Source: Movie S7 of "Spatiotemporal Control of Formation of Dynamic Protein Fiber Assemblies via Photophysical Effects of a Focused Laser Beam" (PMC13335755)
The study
The authors focus a continuous near-infrared laser (1064 nm) at the air/solution interface of droplets of purified tubulin, with or without the motor protein kinesin and ATP, and test what the laser does to the proteins in a water-based buffer. There are no cells.

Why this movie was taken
To follow kinesin by fluorescence in a droplet containing tubulin, kinesin and ATP. Unlabelled porcine brain tubulin (20 µM) is mixed with GFP-fused kinesin (K560-GFP, 8.4 nM), GTP and 1 mM ATP. The grey signal is GFP-kinesin; tubulin itself is not labelled. Single panel, confocal fluorescence. The laser (0.5 W) is focused on the top surface of the droplet, on from t = 0 s and off at t = 100 s; filming continues afterwards. For the matching figure, the imaging area was shifted toward the lower right during recording, and the focus changed at laser switch-off. No clock or scale bar is visible in the two frames seen; frame interval and scale are not stated. The identification follows the caption; the file number does not match it, so it is not fully certain.

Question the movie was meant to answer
Where does the GFP-kinesin signal appear, and does its pattern change over time, during and after laser irradiation?

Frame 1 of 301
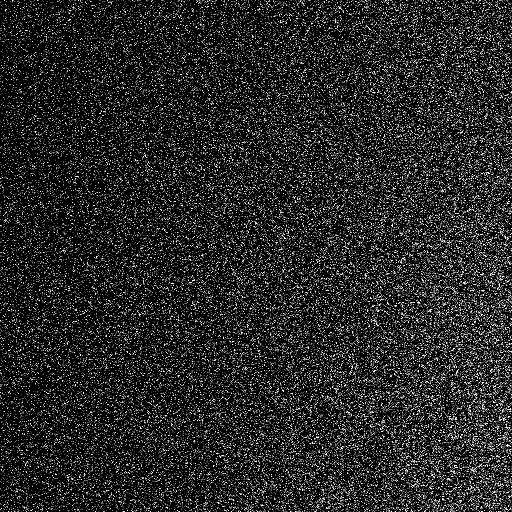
The droplet holds a minimal motor-filament system: αβ-tubulin dimers, GTP, ATP and a trace of K560-GFP, roughly one motor protein for every 2,000 or more tubulins. K560 is a truncated kinesin-1 that pairs into a two-headed motor. In other work it binds weakly to free tubulin but firmly to microtubules, stepping about 8 nm per ATP toward the plus end. GTP-tubulin can polymerise when warm and concentrated enough, although 20 µM is modest for spontaneous nucleation. Because tubulin is unlabelled, only kinesin reports here: bright lines or patches would mean motors have gathered, possibly on microtubules but equally on aggregated protein.

The laser at the air/solution interface could collect protein by optical force, and water absorbs at 1064 nm, so local heating, surface-tension-driven flow and evaporation could also concentrate, polymerise or denature it. The movie asks where kinesin goes, and whether its pattern outlasts the laser.

At this starting point, kinesin appears dispersed: the signal is faint and grainy, with no filament, cluster or focal spot. At nanomolar concentration the grain is mostly detector noise, not individual motors. The shallow rise toward one side probably reflects the curved droplet surface crossing the focal plane or uneven illumination, though surface-adsorbed kinesin cannot be excluded.

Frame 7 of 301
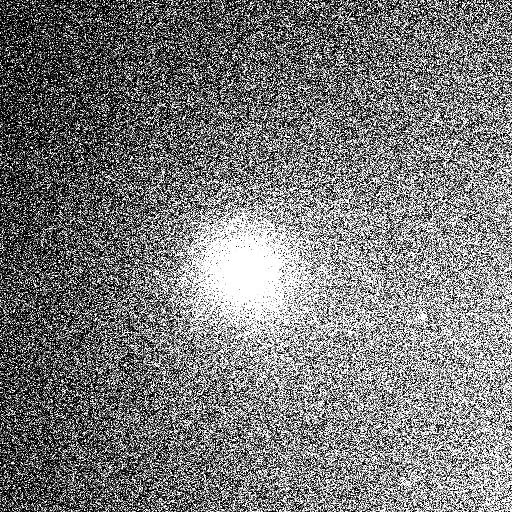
Kinesin is now gathering at one fixed place, presumably the laser focus. After a brief lag, a faint haze of GFP-kinesin condenses into a compact spot that brightens steadily without moving. This gradual build-up fits delivery and retention of protein better than a direct optical effect such as two-photon excitation of GFP, which should appear at once. Heating alone would normally dim GFP.

With only about five kinesins per cubic micrometre at the start, the motors must come from a much larger volume, probably carried by surface or convective flow. Optical force on a single protein is weak, so tubulin assemblies may form first and capture kinesin. The round, structureless accumulation shows no filaments, so it could be dense microtubules, aggregate or concentrated solution. Its centre is saturated, so the apparent widening may partly be brightening.

Signal also rises across the surroundings, more strongly on the already brighter side, suggesting wider enrichment near the interface or the surface shifting into focus. A small separate speck may be a protein cluster.

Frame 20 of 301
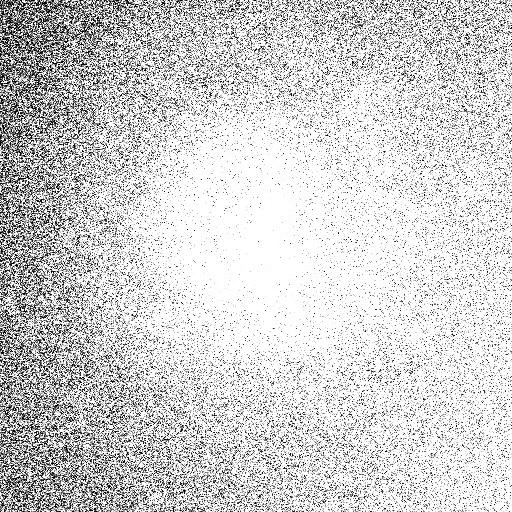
Kinesin keeps accumulating around the presumed focus, and the compact spot becomes a broad cloud. Until about frame 16 it grows unevenly: a dense core gains a dimmer lobe on one side, as expected if flow brings in protein or spreads it sideways, or if the assembly grows outward in one direction. Over the first half of this growth the surroundings dim slightly. That weakens my earlier suggestion of steady enrichment near the interface, though it could mean local depletion or a focus change.

Between frames 16 and 18 the signal jumps across the whole field, then partly falls back by frame 20. Nanomolar kinesin is unlikely to be delivered everywhere so quickly, so a focus shift, a moving droplet surface or altered detection is more likely than sudden binding.

The cloud remains, with a broad margin and faintly patchy centre. Clipping hides its interior, so microtubules, aggregate and concentrated solution all remain possible, and motor stepping is not shown.

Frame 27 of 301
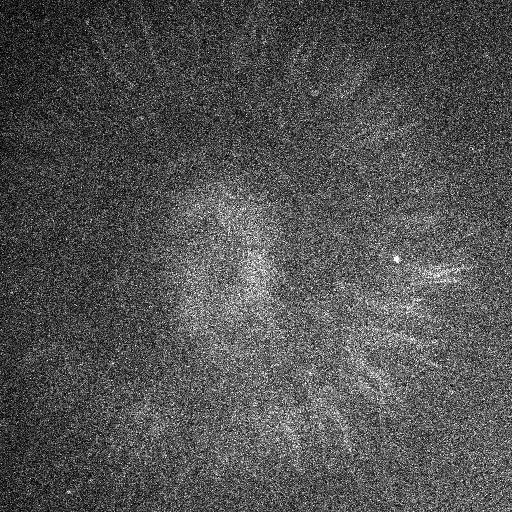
Kinesin is now on filaments, most probably microtubule bundles. At frame 21 the signal falls by about two-thirds and sharpens in one step, revealing fine streaks fanning out around a hollow core with a denser bar on one side. The earlier "structureless" cloud was therefore hidden by saturation or blur, and when the filaments first formed cannot be seen. An optical change this abrupt could be laser switch-off, refocusing or lowered detection. Aligned streaks favour polymerised tubulin over uniform aggregate, although the core could still contain either.

The fringe then spreads outward on nearly all sides. Next to the core it starts inside a bright speck, then extends past it, while speck and core keep roughly the same spacing, so field drift alone cannot explain this. Meanwhile the zone between core and fringe empties relative to both. Kinesin walking toward outward-facing plus ends would give this pattern, as would filaments sliding outward. Growing tips or outward flow could contribute; polarity and individual steps are not resolved.

The whitening at frame 26 reverses in one frame with the layout intact, so brightness jumps reflect detection, not kinesin binding, and absolute intensity cannot show loss or gain.

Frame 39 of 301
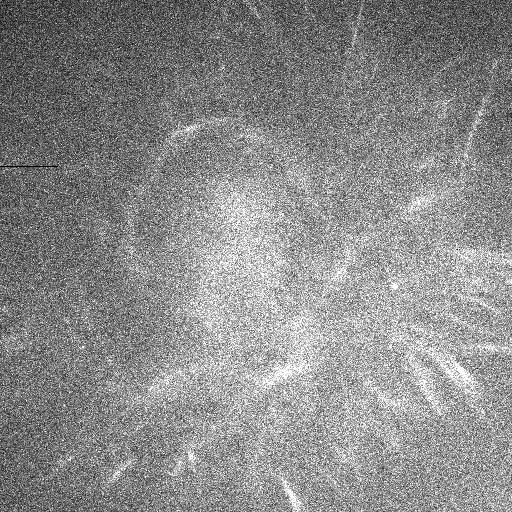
Kinesin now marks two arrangements of filaments: radial bundles around the edge and a thin, curved rim enclosing the core. The rim appears abruptly at frame 32, just as the core loses much of its hollow look and the bundles become crisper. So many changes at once suggest a new focal plane rather than sudden assembly, and the hollow core I described may belong to one depth only. Like the sharp change at frame 21, this could mark laser switch-off. The rim then persists through frame 39 at roughly constant size. It could be filaments bent around a dense core, or motors gathered at its boundary; polymer is not distinguishable from aggregate there.

The outer fringe has moved farther out. Its streaks began just beyond a bright speck and now begin well past what is probably the same speck, although it is lost from view for several frames, while the distance from speck to core has changed little. Continued kinesin walking, filament sliding or flow all remain possible, though the focus change could contribute. The whitening from frames 36 to 38 reverses with the layout intact, so it is not kinesin binding.

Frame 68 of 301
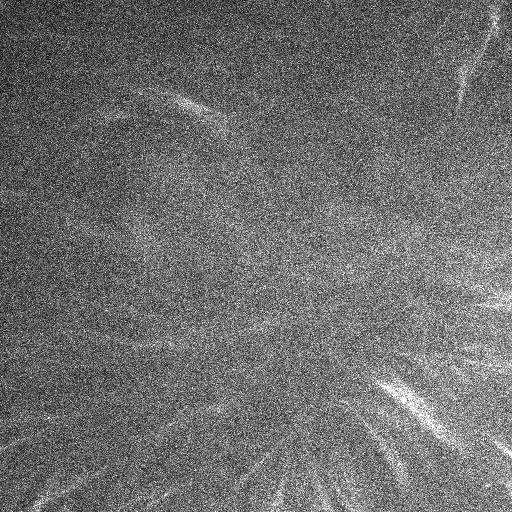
Kinesin stays on filaments, but the pattern shifts from a filled core with a closed rim to rim fragments and fewer, thicker outer bundles. Through frame 49 the rim becomes angular, as if filaments around the core straighten or are pulled taut, while the core dims and separates into two lobes within the same plane. By frame 68 a short, bright arc remains and one outer bundle dominates. Neighbouring microtubules may have merged, although linked motors, crowding or a different optical slice could each explain this.

Between frames 52 and 53 a new plane appears in a single step: the rim weakens, bright specks and fine radial streaks sharpen, and the two-lobed core carries over unchanged in layout. Splitting of the core is therefore not just the result of refocusing, although slower focus drift could contribute. The specks blur from frame 63 and are gone by 68, so depth explains some of the core's later loss. The switch at frame 53 is another candidate for laser switch-off, weakening my link to frame 32.

Specks and core shift together, indicating field movement. An outer speck first lies among the streaks, then nearer their inner edge, hinting at modest further outward transport.

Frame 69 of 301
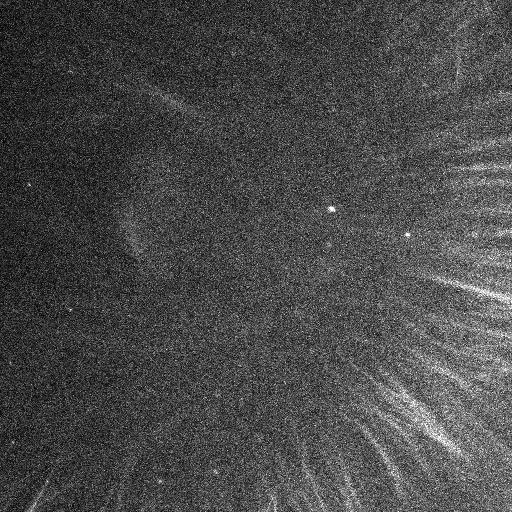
Kinesin remains on many fine radial filaments, and the apparent consolidation into one dominant bundle was largely an effect of depth. In a single frame, the specks return, the core's faint patches reappear, the rim arc dims and numerous thin streaks emerge beside the thick bundle, which stays in place but looks looser and more split. Such a coordinated switch is best explained by refocusing into the layer seen around frame 53, not by filaments separating or motors rebinding. This weakens my earlier suggestion that neighbouring microtubules had merged.

The assembly therefore seems layered: rim fragments and coarse bundles dominate one depth, specks and a fine radial array another. Within the finer layer, the outer speck now sits just inside the nearest streaks, with a kinesin-poor zone between core and fringe. That agrees with continued outward movement of kinesin or its filaments since frame 53, but an imperfect return to the same plane could produce the same shift. The specks are probably protein clusters, useful mainly as depth and position markers.

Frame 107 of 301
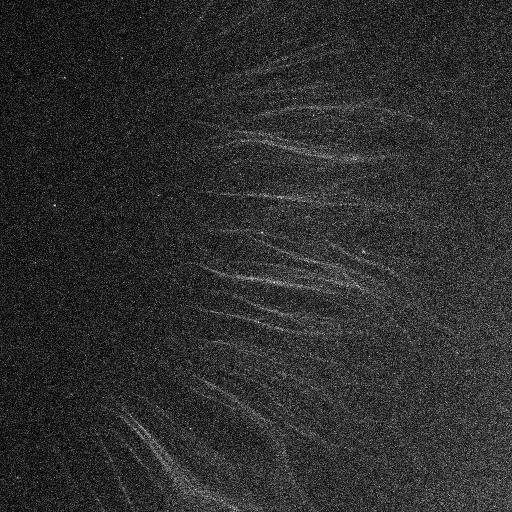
The kinesin-decorated filaments themselves now appear to move and bend, so kinesin walking along static tracks no longer explains the pattern alone. After frame 69 the imaging area shifts toward the array's outer side, so the core leaves view and its fate cannot be followed. From frame 75 the specks drift together toward the core side while the bundles' inner ends, from about frame 88, hold almost still. Specks inside and beyond the fringe shift by similar amounts, which fits field drift and implies that the array advances outward past them, widening the kinesin-poor gap. Uniform flow carrying the specks inward remains possible.

By frame 107, initially near-straight bundles are wavy, and some meet at their outer ends. That suggests buckling, probably from motor-driven sliding or gliding against drag, though flow or elongation against resistance could also bend them. K560 lacks the tail that helps crosslink microtubules, so motors anchored at the interface or on aggregates are plausible, but not shown.

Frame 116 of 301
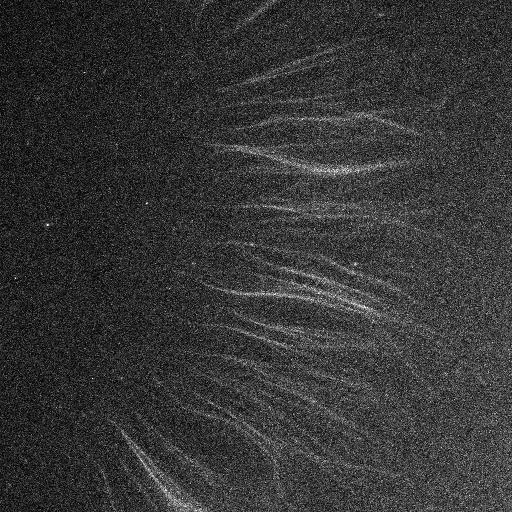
The kinesin-bearing bundles keep reshaping one by one, which supports local forces between filaments over uniform flow or field drift alone. The bundle with the clearest wave deepens its bend slightly, and its forked inner end closes into one strand. Below it, several strands draw together toward their outer ends. A nearly straight bundle between them does the opposite, becoming kinked and loosening into separate strands. Motor-driven sliding or gliding could both gather and fray microtubules this way; crowding, local flow or a slight depth change remain possible, and no individual motor steps are resolved.

Specks within and inside the fringe drift together, more sideways than toward the core, and the wavy bundle and the strands below it move with them by nearly the same amount. Only the loosening bundle fails to follow the small inward part of this drift. The array as a whole therefore shows little outward advance over this interval, even though its bundles change shape.

The sharp brightening at frame 116 raises the background too, so it probably reflects detection rather than fresh kinesin binding.

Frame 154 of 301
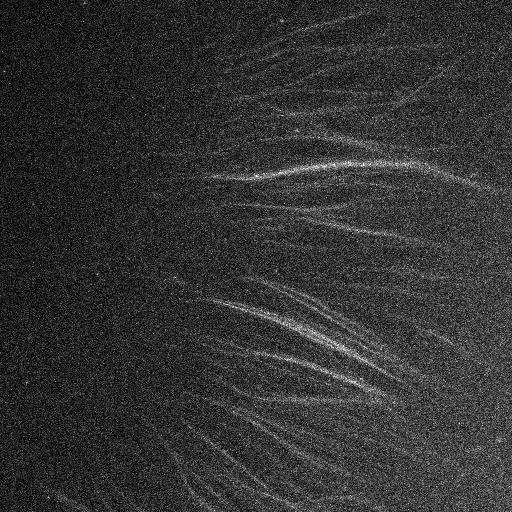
The kinesin-bearing filaments are now pulling together into fewer, stronger bundles, separated by wider gaps. In the middle of the array, several converging strands close up step by step into one thick, curved bundle with a finer pair alongside, and a second bundle forms from its neighbours. This gradual gathering revives the merging I doubted at frame 69, though the specks fade late, so some change of depth remains possible. K560 crosslinks poorly, so crowding or motors held on aggregates could zip microtubules together.

The bundles also swing sideways and steepen, whereas trackable specks mainly drift toward the core, with a sharp step between frames 150 and 152 when the field moves, so field drift alone cannot explain the steepening. Inner ends lag far behind that drift, consistent with outward advance.

The wavy bundle's trough and the broad crest that forms beyond it travel with the specks, so these bends stay nearly fixed in the solution while the inner end retreats past them. A filament gliding along its own curved path would do this, although loss or tilting of the inner end would look similar. Its longer outer end appears quickly by frame 129, as other filaments also emerge, so refocusing or end-to-end joining is likelier than growth. The frayed bundle becomes offset, branching strands, consistent with sliding but not proof of it.

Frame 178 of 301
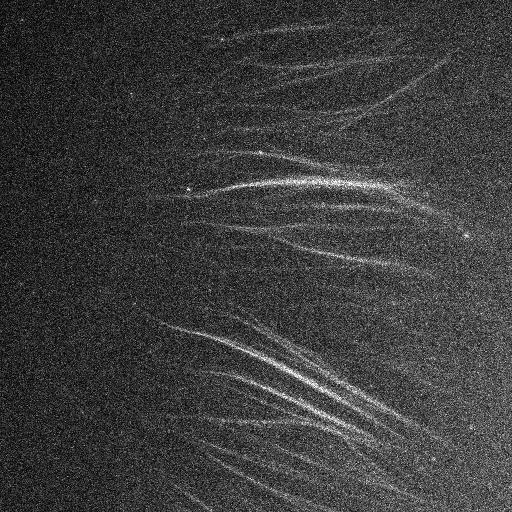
The kinesin-bearing bundles largely keep their layout and mostly shift together toward the core side, so much of this interval is field drift. Outward movement survives in a smaller, relative form. A speck beside the wavy bundle starts slightly outward of its inner bend and ends inward of it, while a speck on the neighbouring filament keeps closer pace with the bundles. The second may be attached, the first free or at another depth. Specks therefore are not all equally good position markers, as I had assumed.

Local reshaping continues. The wavy bundle develops a sharper outer shoulder, beyond which its strands splay, as if compressed or sheared there. The thick bundle in the middle of the array becomes narrower and better defined, while its flanking strands stay separate, so merging is incomplete. Motor-driven sliding could produce both effects, though refocusing probably contributes: a strand below the wavy bundle sharpens gradually. The filaments' persistence shows a durable assembly, but not whether kinesin is still stepping.

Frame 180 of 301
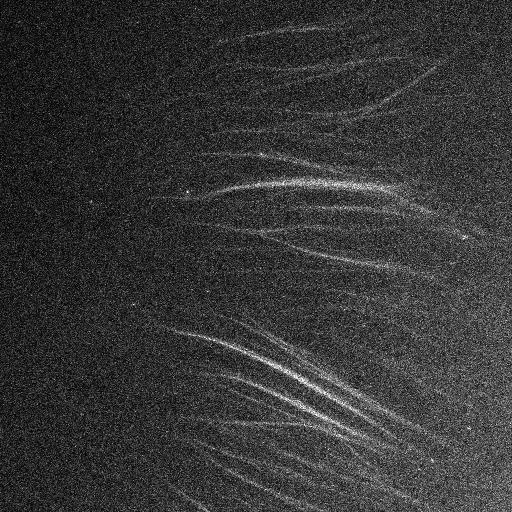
Kinesin stays on the same filament array, and the motor-filament system shows no clear reorganisation over these two frames. GFP-kinesin on the bundles, the specks and the surrounding background all dim and soften together at frame 179, then return in the same layout at 180. Motors could hardly leave and rebind every filament in that pattern, so a brief focus or detection change explains the dip better than loss of kinesin or filament disassembly.

The array does not return at exactly the same depth: a few specks vanish or appear, and one of the lower bundles now resolves locally into separate strands. Several lower bundles also begin slightly farther outward, although the specks that persist barely move. That agrees with slow outward sliding, but a tilted inner end leaving the optical slice would look the same. The bends and junctions persist, so the filaments hold their shape over this short interval.

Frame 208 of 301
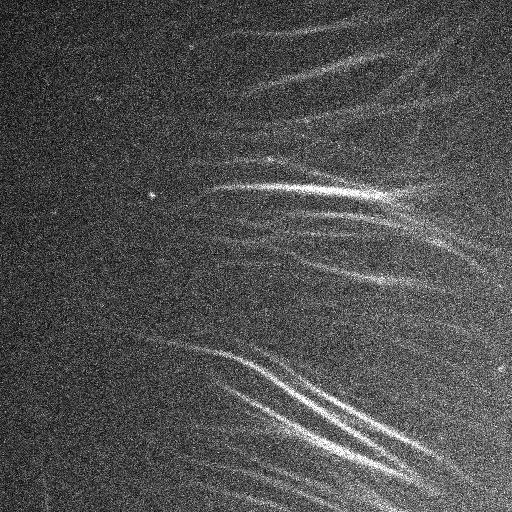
Motors and filaments keep gathering into stronger bundles, while some junctions open. In the upper array, two strands close across their gap into one straighter bundle by about frame 199. Lower down, a set of loose strands compacts into a dense bundle, as would happen if kinesin or crowding zipped microtubules together. Background brightens too, so extra kinesin cannot be inferred.

The reverse happens nearby: the thick middle bundle flattens while its outer end splays into a brush, and a Y-junction beneath it loosens. The long lower bundle, smoothly curved before, acquires a shoulder near its inner end by about frame 203. Such local bending and fraying fit sliding against drag or attachments, although refocusing may hide or reveal strands.

The speck beside the middle bundle drifts toward the core, whereas a speck on the neighbouring filament moves slightly outward. Field drift alone cannot do both, which strengthens the case for filament-bound material advancing outward relative to free material, though flow differing with depth remains possible.

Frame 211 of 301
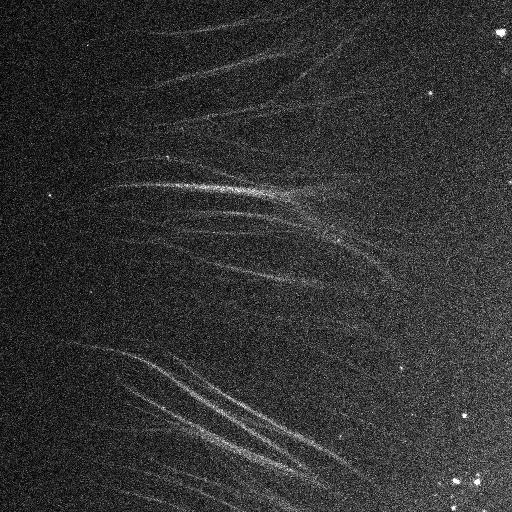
The kinesin-bearing filaments hold their arrangement while the imaging area moves outward again. Bundles, the speck on the upper filament and free specks all shift toward the core side by nearly the same amount in about two frames, so this step is field movement. The small differences vary with height in the image, as expected from line-by-line scanning of a moving field, and are not evidence of sliding.

The new view suggests that the array has a finite outer edge at this depth: bundles taper or fray, and beyond them kinesin appears mostly as diffuse signal and isolated bright clusters. Those clusters are probably aggregates, perhaps with trapped tubulin; delivery of kinesin along the filaments is not shown, and filaments may simply leave the focal plane.

As overall signal falls, the dense lower bundle resolves into strands joined by a faint side branch, so the compaction I described by frame 208 was at least partly brightness or focus. The dimming includes the background and does not show kinesin release.

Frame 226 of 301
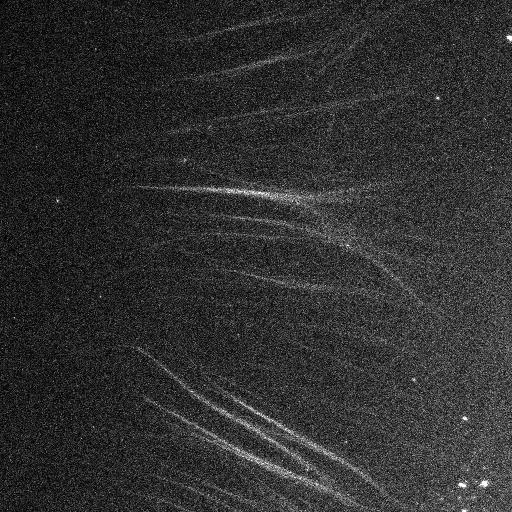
The kinesin-bearing filaments are now advancing outward, largely along their own length. Most free specks shift slightly outward together, the likely field drift, but several bundles' inner ends retreat from the core side two or more times as far, gradually over the interval. Outer parts of the curved bundle and of the lower bundles reach farther at the same time, and the thick bundle's fork and the speck on the filament above it outpace the free specks.

This is the clearest support so far for filament gliding, as expected if motors held at the interface or on aggregates push microtubules. Brightness variations inside the thick bundle move outward along with its ends, which shortening or tilting at the inner end alone would not produce. Because only kinesin is labelled, a travelling band of motors on a still filament is harder to exclude, and flow could contribute.

The speck near the curved bundle moves only with the free ones, so it is probably not riding a filament. The long lower bundle's bend sharpens and moves outward, with a faint inner tail still trailing from it toward the core side, as if the filament bends round a snag while sliding. Higher up, a side branch separates from its neighbour, so links remain reversible, or it has left focus.

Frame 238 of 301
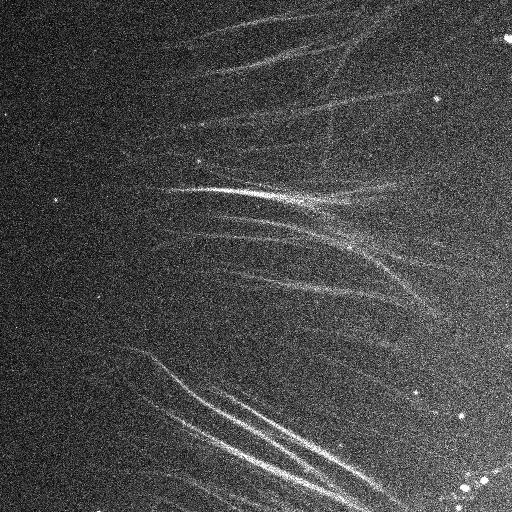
The kinesin-bearing filaments keep sliding outward, now against a field that has almost stopped drifting. Most isolated specks barely move, yet the thick bundle's bright inner end retreats steadily from the core side and the speck on the filament above it travels the same way. That supports gliding of filaments with attached material, although shortening or tilt at inner ends could contribute.

Filaments meet as they advance. The bundle below the curved one gradually reaches its outer part, and the middle strand of the lower trio extends to join its neighbour. The two uppermost filaments bow or kink more, consistent with compression under uneven motor force.

The long lower bundle's bend moves outward with its faint inner segment still attached, so the filament stays continuous through the bend. One speck near the faint lower filaments drifts steadily sideways while nearby clusters take other directions, so local flow or filament transport also acts. The final brightening includes the background and does not show new kinesin binding.

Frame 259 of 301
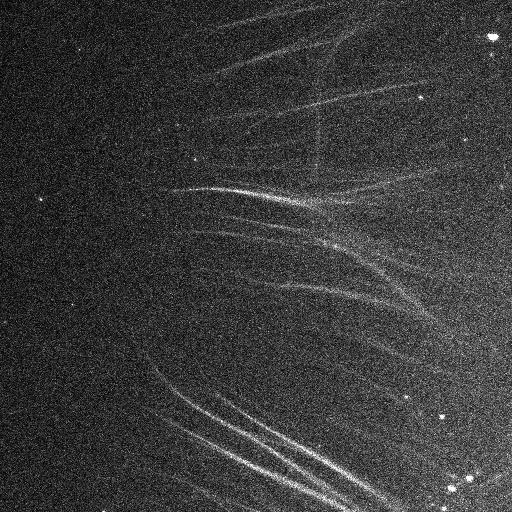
The kinesin-bearing filaments keep gliding outward, and compression gives way to straightening in the upper array. Most free specks drift toward the core, yet the thick bundle's inner end moves the opposite way and its upper prong reaches much farther out. The speck above it barely shifts, so it still moves outward relative to the free ones, but slower than the bundle.

The two uppermost filaments lose their bow and kink, so that buckling was reversible, as expected if uneven motor force or a snag is released. The long lower bundle's outer bend moves roughly with the field, while its shallow inner tail fades and a steeper segment leads into the bend. Filaments may be threading through a fixed path, although tilt or dimming could hide the tail.

A crosswise filament drifts with the free specks instead of being swept along by the radial bundles, which argues against one uniform outward flow unless it lies at another depth. Overall dimming includes the background, so it does not show kinesin release.

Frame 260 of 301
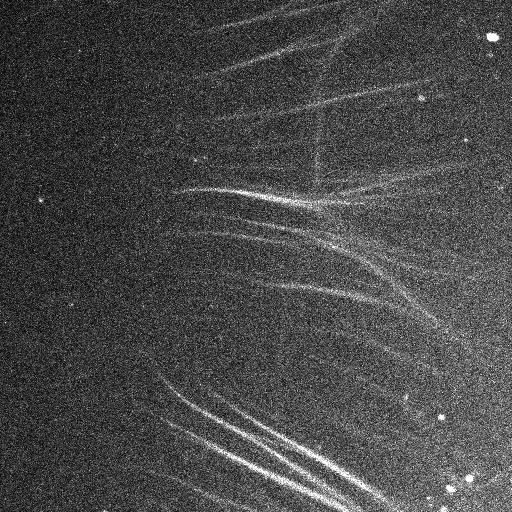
The kinesin-bearing array shows no clear reorganisation in this single step. The large clusters barely move, while several small specks blur and a faint one appears beside another, so the optical slice has probably shifted slightly in depth. GFP-kinesin brightens in the background as well as on the filaments, which therefore does not show new binding.

The new slice does test apparent contacts. The bundle below the curved one now fades before reaching it, so the meeting I described by frame 238 may be a crossing at different depths rather than a firm link. The crosswise filament can now be traced down to the thick bundle's fork. It therefore lies close to that bundle in depth, which slightly strengthens the case against one uniform flow, although attachment is not shown.

The thick bundle's longer prong and the long lower bundle's slightly outward-shifted bend agree with continued gliding, but the focus change could explain both.

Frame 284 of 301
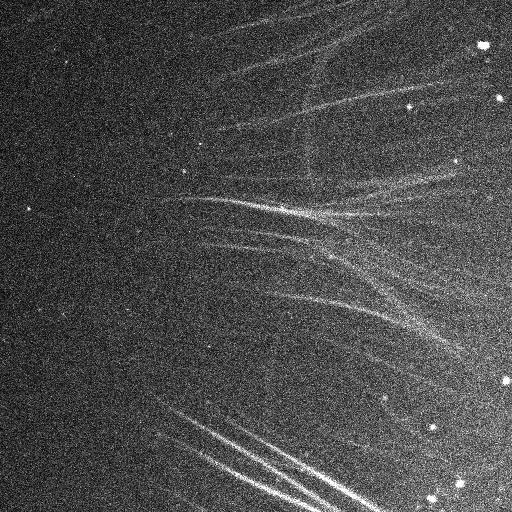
The kinesin-bearing filaments keep gliding outward and leave kinesin-bearing specks behind, while most free specks drift gradually toward the core and slightly sideways. The third filament from the top withdraws along its own line, and a row of small specks remains where its inner part had been. The speck above the thick bundle, which earlier moved outward with its filament, now keeps pace with the free specks as that filament's inner end pulls past it. Motor clusters held in place while microtubules slide off them would give this, although motors dropped from a shortening or tilting filament could too.

The upper strand of the lower trio, the second filament from the top and the bundle below the curved one also retreat from the core side, and the thick bundle's middle prong reaches farther out. Inner and outer changes together favour sliding over shortening alone.

The long lower bundle loses its steep inner bend by about frame 276 and becomes nearly straight, as if its tail was pulled through or left focus. The bundle below the curved one now visibly runs into its outer part, so its earlier gap was probably focal, though attachment remains unproven. The crosswise filament again follows field drift, which argues against one uniform outward flow.

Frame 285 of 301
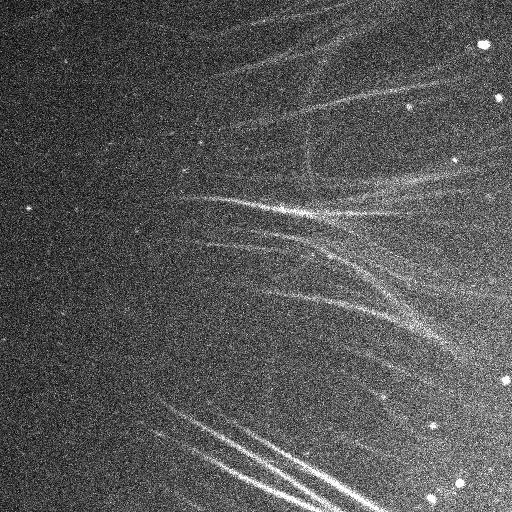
The kinesin-bearing array does not clearly reorganise in this single step. The large clusters stay almost still and the main bundles keep their courses, while several faint strands sharpen or fade, so a slight depth change is likelier than binding or assembly.

The new slice clarifies some connections. The crosswise filament now traces a continuous curve from the second filament from the top, past the third, to the thick bundle's fork, so it probably lies close to all of them in depth, although crosslinking is not shown. The speck near the faint lower filaments now appears to sit along one of them, so it may be filament-bound cargo or aggregate.

The bundle below the curved one becomes traceable slightly farther toward the core, opposite to the expected gliding. Focus alone can therefore move apparent inner ends, and gliding must be judged over longer intervals.

